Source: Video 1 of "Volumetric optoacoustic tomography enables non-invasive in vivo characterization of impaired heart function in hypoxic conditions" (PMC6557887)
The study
The authors use volumetric optoacoustic tomography (VOT) to image the hearts of living, isoflurane-anaesthetised mice (129S/Sv/C57BL6 mixed background) non-invasively. The mice had been kept for 21 days in normal air or in 10% oxygen (chronic hypoxia). The study measures passage of an injected dye (indocyanine green, ICG) through the heart and also cardiac cycles.

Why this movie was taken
It shows a reconstructed VOT image sequence of the beating heart. From the text it is most likely a hypoxia-exposed mouse, but the caption does not say so. Single panel; brighter colour (black through purple and orange to yellow) is presumably stronger optoacoustic signal, produced by light absorption at 800 nm. It is not stated whether ICG is present, whether the view is a slice or a projection, or how it is oriented; no structures are labelled. Acquisition was 100 volumes per second, resolution about 200 µm; playback speed is unknown and no clock is printed. Scale bar 3 mm.

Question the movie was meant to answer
How does the signal in the heart region change over successive cardiac cycles, and what is the timing of the beats?

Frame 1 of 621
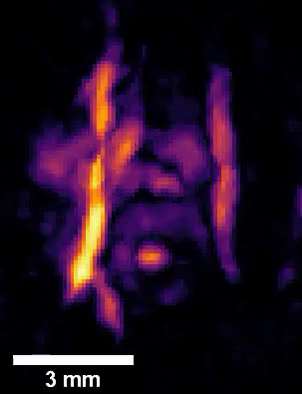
The system is a mouse heart pumping inside a closed chest under isoflurane. Absorbed light generates the ultrasound that makes the contrast. At 800 nm, oxy- and deoxyhaemoglobin absorb almost equally, so without dye the signal would report how much blood is present rather than its oxygenation; any ICG would add to it. The right heart sends blood to the lungs and the left heart to the body, and each chamber fills in diastole and empties in systole. Anaesthetised mice typically beat about 400 to 500 times a minute, so 100 volumes per second would give some 12 to 15 samples per beat. If this mouse lived in 10% oxygen, constricted lung arteries would probably have loaded its right ventricle and erythropoietin raised its haematocrit, but one frame shows neither.

Blood is now concentrated in two long, roughly parallel vessels about 3 mm apart, probably the internal thoracic vessels beside the sternum. Between and partly across them, broader, weaker patches probably include cardiac chambers and great vessels, and a compact focus within a dim, rounded region could be a blood pool or a vessel cut across. Which chamber is which, and whether the heart is filling or ejecting, cannot be told yet; rhythmic change should separate beating parts from the chest wall.

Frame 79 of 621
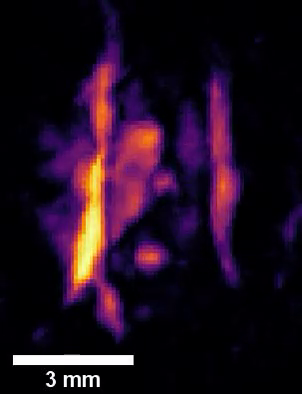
The heart is cycling between two opposite distributions of blood. In the current phase a two-lobed pool about 3 mm long has filled beside the more strongly absorbing chest-wall vessel, while the rounded patch nearer the other vessel and the band above the compact focus have faded. The pool has already filled three times, around frames 19 to 25, 39 to 43 and 58 to 63, with the reverse pattern in between, so it recurs and is not a one-way arrival of dye. Reciprocal filling is what atria and ventricles do, and the lobes' dim waist could be a valve plane, but contraction swinging chambers through the imaged plane could look similar.

The long vessels and the compact focus stay put, supporting chest-wall vessels and showing no breath. The refills are about 19 to 20 frames apart, probably one beat each. If every frame is one 10 ms volume, that is near 310 beats a minute, but the movie has no clock. The outer flank patch, strong until frame 5, has not regained that strength; with the chest still, breathing is an unlikely cause.

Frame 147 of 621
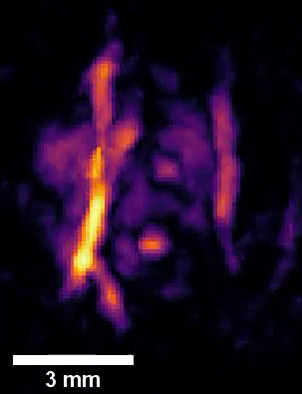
The heart keeps beating but has slowed, because it now rests for a while in a third distribution of blood. The two-lobed pool, full until about frame 83, drops within a few frames to a narrow upper lobe while the outer flank patch becomes strong, and this state holds to about frame 93. The rest ends when flank and upper lobe fade together and blood signal gathers in the rounded patch near the opposite vessel; the pool then refills by frame 105. The sequence runs again, with rest near 115 to 121, the emptied state near 123 to 129 and refilling by 133. A third rest has begun now.

Refills are therefore about 28 frames apart instead of 19 to 20, while the stretch from emptied to full keeps nearly its former length. Resting diastole is the part of a cardiac cycle that usually stretches when the heart slows, so the flank state is probably diastole. Chamber identity stays open, since the heart could also be twisting through the imaged region. The lack of lasting rise argues against a dye bolus. Breathing probably explains a separate change now, as the compact focus and parts of the chest-wall vessels shift together by about 0.3 mm.

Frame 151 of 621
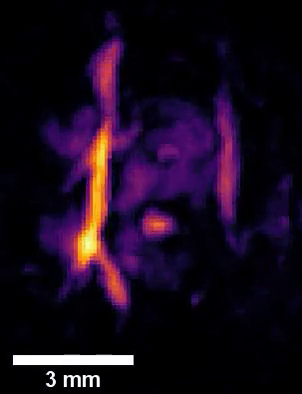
The chest is probably in mid-breath, carrying vessels along while the heart keeps beating. The lower fork of the strong chest-wall vessel shifts about 0.35 mm and the compact focus about 0.5 mm in the same direction. The motion is speeding up: the focus covers about 0.2 mm in the first half of the interval and 0.3 mm in the second. A second, fainter focus moves similarly, but the far vessel moves less, so the chest wall is tilting or deforming rather than sliding as one block. Under isoflurane, mice typically take slow breaths with brief inspirations, which would suit this quickening, though the direction here does not say whether air is entering or leaving.

The shared travel strengthens the case that the compact focus is a vessel coupled to the chest wall. Meanwhile blood signal falls in the flank patch and upper lobe and rises slightly between the long vessels. That matches the end of the earlier rests and could be emptying and filling, but breathing could also carry these pools through the imaged region, so this interval is a poor one for timing a beat.

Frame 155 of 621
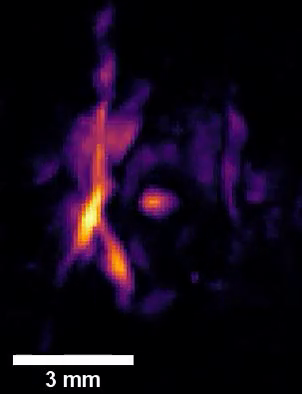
The breath is still carrying the chest wall, passing its fastest point, while blood is redistributing around the heart. The vessel fork, compact focus and a faint distal spot travel another 0.5 to 0.6 mm together, bringing the total since frame 147 to about 1 mm. The focus moves a little faster before frame 153 than after it. If the fork is the internal thoracic vessel's division into superior epigastric and musculophrenic branches, it marks the tailward end, so this movement is headward, as when ribs rise on inspiration; that remains a guess.

The upper strong vessel and its partner both dim. They more likely tilt out of the best-detected region than lose blood within a few frames.

By frame 155 a pool about 1.7 mm wide has strengthened across the upper strong vessel, while the blood between the long vessels has faded, mainly after frame 153. An atrium or great vessel filling as a ventricle empties could do this, but so could breathing that brings another chamber into view.

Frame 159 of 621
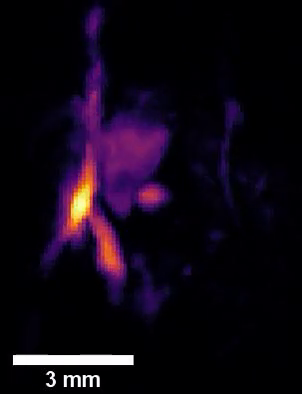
The heart is shifting blood back toward the midline as the chest-wall breath slows. The pool that straddled the upper strong vessel loses its outer part, while its inner part extends tailward (on my guessed orientation) into a fainter second lobe beside the compact focus. By frame 159 it is about 2.6 mm long with a dim waist, resembling the earlier two-lobed pool. The rounded patch near the opposite vessel persists at frame 157 but has nearly vanished by 159, so the earlier reciprocity returns.

Ventricular filling after an atrium or great vessel held the blood could produce this. The pool's inner edge advances about 0.8 mm while the fork moves 0.4 mm outward and headward, so riding on the chest wall cannot explain it. Cardiac rotation or diaphragm descent still could.

The compact focus moves only about 0.15 mm, almost all of it before frame 157, and the fork slows too. The chest wall has glided smoothly from fast travel to a near standstill, so this is probably the far point of the breath.

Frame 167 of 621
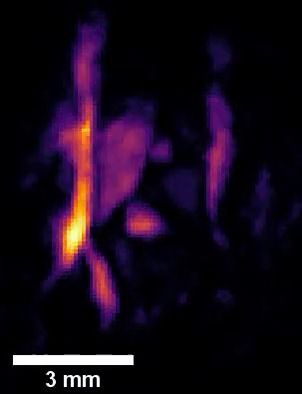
The breath is now reversing: the chest wall is carrying its vessels back, probably passive expiration if the headward travel was inspiration. The fork and compact focus return together by about 0.7 to 0.8 mm, roughly half the accumulated shift. Both long vessels regain signal along their length, which supports my reading that they had tilted out of the best-detected region rather than lost blood.

The heart keeps redistributing blood meanwhile. The two-lobed pool keeps its waist through frame 163, then by 164 becomes more even, and by 167 it is one narrower, tapered pool with the lower lobe gone. The flank patch across the strong vessel brightens as this happens. That resembles the state at frame 147, so one chamber may be emptying as its neighbour fills, but the chest wall's return could re-expose the patch too. The waist's disappearance weakens my valve-plane idea, since a fixed partition should persist. A beat length still cannot be read while breathing overlaps the cycle.

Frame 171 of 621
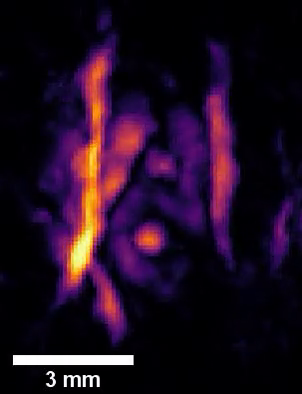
The chest wall is continuing its probable expiratory return while the heart moves blood independently of it. The fork and compact focus travel another 0.4 to 0.5 mm tailward, and both long vessels strengthen further as they come back into the best-detected region.

The blood pool beside the strong vessel moves against this: its inner edge retreats outward by about 0.3 mm while the fork drifts slightly toward the midline, and its tailward tip shortens, as a chamber's might during ejection. Yet its two remaining cores brighten, so narrowing alone does not prove lost volume. Blood signal meanwhile rises in a band beside the opposite vessel and in a dim arc partly surrounding the focus, restoring the reciprocal pattern. The arc could be a filling chamber or perfused heart muscle re-entering view. The dark gap separating pool from arc might be a septum or chamber wall, although reconstruction can also darken the edges of strong absorbers.

The waist has now returned, so its earlier disappearance was transient and less decisive against a valve plane than I suggested.

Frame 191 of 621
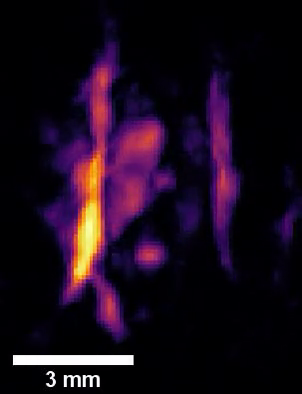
The chest wall completes its probable expiratory return and settles, while the heart goes on moving blood. The compact focus travels a final 0.4 mm tailward and the fork about 0.2 mm; the focus has then returned by about 1.5 mm, and both barely move after frame 181. The outward journey took about 14 frames and the return about 25, slowing toward its end, which suits active inspiration followed by passive recoil. What follows is probably the pause between breaths.

During it the two-lobed pool, which had narrowed and then almost vanished between frames 177 and 181, refills by 191 to nearly 3 mm long and spreads toward the midline. The rounded patch near the opposite vessel and the arc around the focus fade as it does. Because the chest-wall vessels are nearly still, breathing no longer explains the exchange well; chamber emptying and filling, or cardiac rotation, does.

The upper lobe returns first, but it keeps growing as the lower one fills. That weakens my valve-plane idea, since an atrium should shrink as it supplies its ventricle; both lobes may belong to one chamber.

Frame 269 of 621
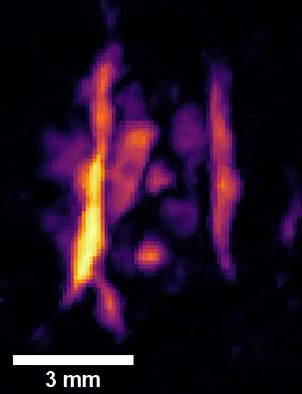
The heart beats steadily through what looks like a continuing pause between breaths: the fork and compact focus hold still, so this stretch shows cardiac motion almost free of chest-wall movement. The two-lobed pool empties near frames 198, 218, 237 and 257, and its lower lobe refills near 210, 230, 250 and 269. Each beat takes 19 to 20 frames, with no long rest in the flank state. When the pool vanishes, blood signal forms a faint, nearly closed ring about 2.5 mm across around the fainter focus. The ring could be perfused ventricular muscle, or the edge of a chamber whose interior reconstructs poorly. The fainter focus barely moves as pools come and go, so it is probably another chest-wall vessel, not a cavity.

The pool drops out within about four frames but takes six to eight to refill, upper lobe first. That would suit quick ejection and slower filling of one chamber, although rotation could be just as uneven. Pool and rounded patch coexist at 230 and now, as refilling begins, so strict reciprocity is too simple: intermediate phases share blood signal between them.

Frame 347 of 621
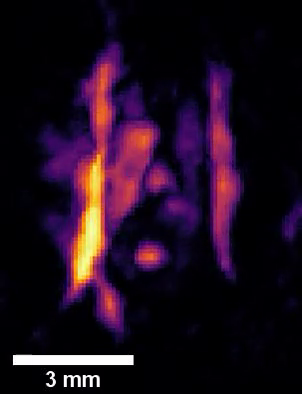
The heart keeps exchanging two blood distributions in a steady rhythm, and the fork and compact focus again hold still, so no breath is evident. The two-lobed pool empties near frames 276, 296, 315 and 334 and refills near 288, 308, 328 and 346. The beat length is therefore 19 to 20 frames, as it has been since the breath ended, and the emptied states at 204, 243, 282 and 321, 39 frames apart, are two beats apart. If each frame is one 10 ms volume, this is about 305 beats a minute, slower than the 434 to 499 reported for most mice under isoflurane [PMC11004241]. Deep anaesthesia could explain that, but the movie does not state how its frames map to volumes.

Each loss brings back the ring around the fainter focus, so ring and pool belong to opposite cardiac phases. It also exposes a stationary stub on the strong vessel, probably a branch. The pool's waist re-forms in the same place, keeping a fixed partition possible, though overlapping chambers would also fit.

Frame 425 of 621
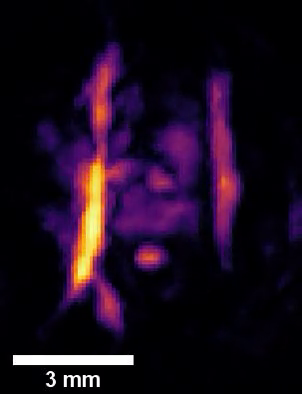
The heart breaks its steady rhythm with one long pause, although the chest is still. The pool stays full to about frame 353, then drops within a few frames to a narrow upper lobe with a strong flank patch, and the heart stays nearly unchanged like this until about 371. The flank then weakens, the rounded patch and branch stub stand out near 373 to 377, and the pool refills by about 382. That cycle lasts about 36 frames against the usual 20. The next takes about 21, passing through the flank state only briefly near 391. Another short rest at 413 to 417 precedes the emptied state now.

The time from leaving the flank state to the end of the full pool stays near 18 to 20 frames, so the rest itself is what varies. A late beat that prolongs diastole would do this: sinus slowing or a dropped beat is possible, but there is no electrocardiogram to tell. The dim surroundings keep changing slightly during the rest, so a frozen image is unlikely.

Now a broad band of blood signal lies between the two foci, making the supposed ring look more like part of a filling chamber or thick perfused muscle, though cardiac rotation could also expose it.

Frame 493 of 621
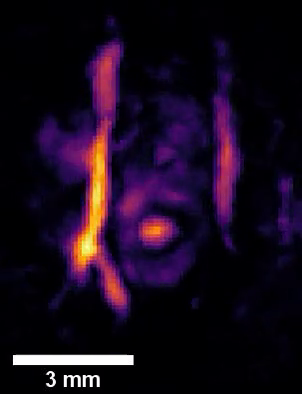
The heart keeps cycling irregularly while the chest pauses, then a second breath moves the chest wall. Through frame 482 the fork and compact focus hold still. The two-lobed pool refills near 428, 458 and 479, so one beat lasts about 30 frames and the next about 21. The long one contains another rest, with a narrow upper lobe and strong flank patch from about 439 to 447; the emptied states at 425, 449 and 471 each precede one refill. The beat therefore has a usual length near 20 frames with pauses added to some cycles.

By 493 the fork and both foci have moved about 0.5 to 0.6 mm headward (guessed orientation) and the far vessel's upper part has dimmed, as in the breath that began near 145. Roughly 340 frames and 15 beats separate the two. Both breaths begin within a few frames of the pool emptying from its full state, which could be chance.

A dim band now curves tailward of the compact focus. It could be ventricular muscle or a blood-filled chamber, brought into view by the breath, the beat or both.

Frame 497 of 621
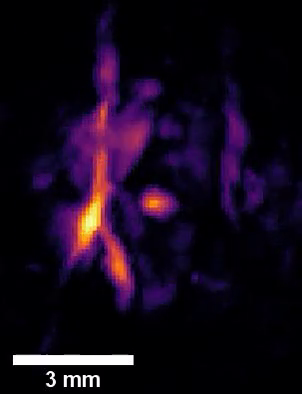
The chest is still moving through its second breath, carrying its vessels headward (guessed orientation) as the heart redistributes blood. The fork and compact focus travel together by another 0.6 to 0.7 mm by frame 497, slowing after 495, which brings the focus's movement in this breath to about 1.3 mm. The far vessel dims again and shifts about 0.2 mm away from its partner. That slight widening favours inspiration, when the ribs spread, although tilt could mimic it.

Blood signal grows from the flank patch inward across the strong vessel, forming a pool about 2 mm wide with a sharp inner edge, while the curved band tailward of the compact focus persists through 495 and mostly vanishes by 497. The first breath showed nearly the same pool at frame 155. A chamber carried into view by breathing would explain that recurrence, but about 15 beats also separate the two frames, so cardiac filling at the same phase remains possible.

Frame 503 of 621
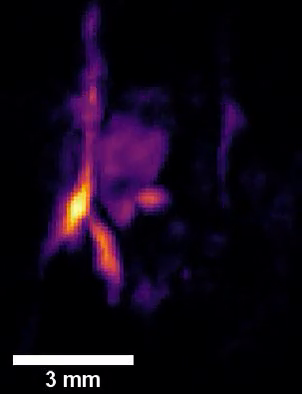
The heart is moving blood toward the midline and tailward (guessed orientation) as the second breath reaches its far point. Between frames 497 and 501 the pool leaves much of the outer flank, its inner edge advances about 0.5 mm, and a fainter lobe extends beside the compact focus; the pool then holds its shape to 503, nearly 3 mm long with a dim waist. The fork moves about 0.4 mm the opposite way, outward and headward, so chest-wall carriage cannot explain the exchange. Chamber filling could, as could cardiac rotation.

The compact focus rises only about 0.2 mm, to its far point near 501, then starts back, flattening and dimming, so its link to the fork is looser than I implied; it may lie deeper or on a part of the chest wall that moves differently.

Frames 155 to 159 showed nearly the same sequence. The images are close but not identical, so this is a second breath and not a repeat of the first. Heartbeat and breath may have coincided again, or breathing may reposition the heart similarly each time.

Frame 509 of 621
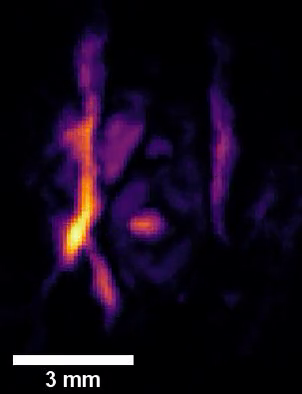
The second breath has turned, and the chest wall is carrying its vessels back, probably by passive recoil, as the heart rearranges its blood. The fork and compact focus return about 0.7 mm together, fastest between frames 507 and 509, and both long vessels regain signal as they re-enter the best-detected region.

The two-lobed pool loses its waist by 505, its lower lobe by 507, and ends as a narrow tapered pool. Flank signal rises, and at 509 a faint broken ring appears around the compact focus. Ejection from the pool while another chamber fills would explain this, and the timing suits it: the pool last emptied near 486, about one usual 20-frame beat earlier. The ring appears during the fastest chest-wall movement, so breathing probably helped expose it.

This order closely matches the first breath's frames 163 to 167, about 342 frames earlier, although the images differ in detail. If each frame is one 10 ms volume, the breaths are about 3.4 s apart, slow even for isoflurane, where a median of 104 breaths a minute has been reported [PMC11004241].

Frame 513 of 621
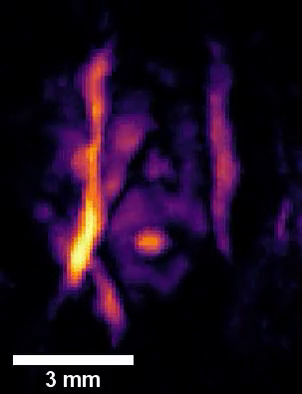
The chest wall is continuing its probable recoil toward the resting position, and more of the heart is appearing in the best-detected region. The fork, the compact focus and the fainter focus all travel about 0.4 to 0.5 mm tailward (guessed orientation) by frame 513, slowing slightly, while both long vessels strengthen along their upper lengths.

Blood signal also rises in a broad surround beside and tailward of the compact focus, joining a band that reaches the opposite vessel. A filling chamber or perfused ventricular muscle could look like this. Because the ring also came and went between breaths, the beat probably contributes, with recoil helping to expose it.

The narrow pool keeps its taper and lengthens slightly tailward, its inner boundary advancing with the vessels, and its two cores brighten. It is therefore not emptying further, and part of its change here is carriage by the chest wall. The comparable stretch of the first breath, frames 167 to 171, differed: there the inner edge retreated while the chest wall came back, so the two breaths do not overlie the cardiac cycle in exactly the same way.

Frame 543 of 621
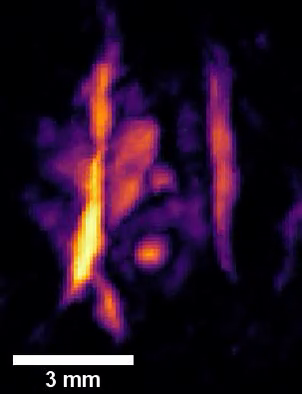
The heart completes an emptying-and-refilling exchange as the chest wall settles into its probable pause between breaths. The compact focus travels a last 0.3 mm or so tailward (guessed orientation), mostly by frame 523, then barely moves. The two-lobed pool broadens at frames 517 to 523 and is gone by 527, when blood signal occupies the rounded patch and a broad band between the two foci. By 533 a sliver of the upper lobe returns; both lobes are present at 537 and stronger at 543, as the patch fades.

The two refills, near 516 and 536, are about 20 frames apart, so the usual beat length returns as soon as the breath ends. With the chest nearly still, this is probably a chamber ejecting and refilling while another does the opposite, or the heart rotating. The pool disappears within about 4 frames and takes 6 to 8 to recover, which would suit quick ejection and slower filling.

After the first breath the heart behaved differently: the pool stayed narrow to about 177 and was gone at 181, whereas here it is full at the corresponding frame, 523. Similar breaths were thus followed by different heart rhythms.

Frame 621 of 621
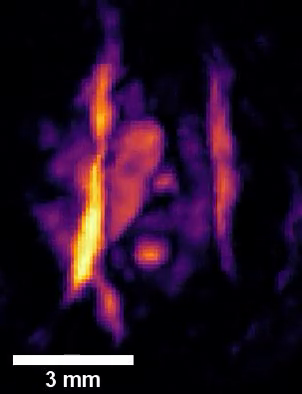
The heart keeps cycling through the same three blood distributions during a probable pause between breaths, since the fork and compact focus hold still. The two-lobed pool refills near frames 556, 594 and 616, so beats last about 20, 38 and 22 frames. The long one contains a rest: from about 567 to 583 the pool is a narrow upper lobe and the flank patch stays strong, with the heart nearly unchanged. The rest ends in the emptied state near 585 to 589, with the branch stub showing, before the pool refills; it empties again near 604 to 612. With the chest quiet, chambers exchanging blood, or the heart twisting as it contracts, remain the best explanations.

The order of full pool, flank state, emptied state and full pool therefore holds here as in earlier long cycles, and the added time again falls in the flank state. The 38-frame cycle is close to two usual beats, as a dropped beat would give, but a sinus pause would fit as well and no electrocardiogram is shown.

The pool ends slightly longer, its lower waist less distinct. Mean signal rises only a few percent, too little to suggest arriving dye.

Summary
The mouse heart repeatedly redistributes blood while slower breaths move the chest wall that carries the two long vessels, probably the internal thoracic vessels. At 800 nm the signal mainly reports blood amount, plus ICG if any is present.

A two-lobed pool beside the strong vessel fills and disappears once per beat. It is full at frames 195, 217, 435 and 621, and gone at 204, 243, 449 and 608. When it goes, blood signal appears in a rounded patch near the opposite vessel and in a ring or band. In a third state the flank is strong and the pool is a narrow upper lobe. This is brief or absent in regular beats but lasts up to about 16 frames in long ones (357–371, 567–583). Chambers filling and ejecting, or the heart twisting through the imaged region, could produce these exchanges.

Two breaths, at about frames 145–185 and 486–525, carry the compact focus about 1.5 mm and back, smoothly, faster outward than back. The far vessel dims, probably by tilting. The heart keeps beating throughout. Mean signal changes by only a few percent, so nothing suggests dye passage.

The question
The movie largely answers this. Blood signal rises and falls with every beat. Between the pool losses at frames 26 and 604 there are 25 beat intervals, counting one loss inside each breath that is less certain. Their median is about 20 frames, their mean 23 and their range 18 to 40. From about 190 to 350 the beat is steady at 19 to 20 frames. It slows to about 28 before the first breath, and single cycles stretch to about 36, 30 and 38–40 frames near 360, 440 and 575. The emptied-to-full part keeps nearly the same length, about 18 to 20 frames, so the added time is spent in the flank state.

If each frame is one 10 ms volume, the regular rate is about 305 beats a minute and the breaths are 3.4 s apart. Reported medians under isoflurane are 466 beats and 104 breaths a minute [PMC11004241]. Deep anaesthesia could slow both, but there is no clock and the frame-to-volume mapping is not stated. Chambers remain unidentified, and the movie cannot show an effect of hypoxia.

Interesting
First, some beats come late. The heart holds the flank state, nearly unchanged but not as a frozen image, before continuing. Diastole is the part of the cycle that normally stretches, so this is probably rest before a delayed beat; the longest cycle, about two usual beats, could be a dropped beat. I am confident of the pauses, not of their cause. An electrocardiogram would decide.

Second, both breaths begin within a few frames of the pool emptying and accompany nearly the same cardiac sequence (compare 159 with 501–503). Coupling between heartbeat and inspiration is known in rats [PMC10423997]; chance is also possible with only two breaths, and the rhythm after them differs (181 against 523). The images are not identical, so replay is unlikely. Recording ECG and respiration over many breaths would test it.

Third, a ring or band appears as the pool disappears (204, 243), and the pool's waist returns in the same place but can vanish (165). The ring could be perfused ventricular muscle, a second chamber's edge, or reconstruction darkening its interior; the waist could be a valve plane, a fold or overlapping chambers. Both lobes growing together toward 191 makes an atrium–ventricle pair less likely. Confidence is low; ECG-gated ultrasound or MRI in registration, and the order in which ICG arrives, would help.

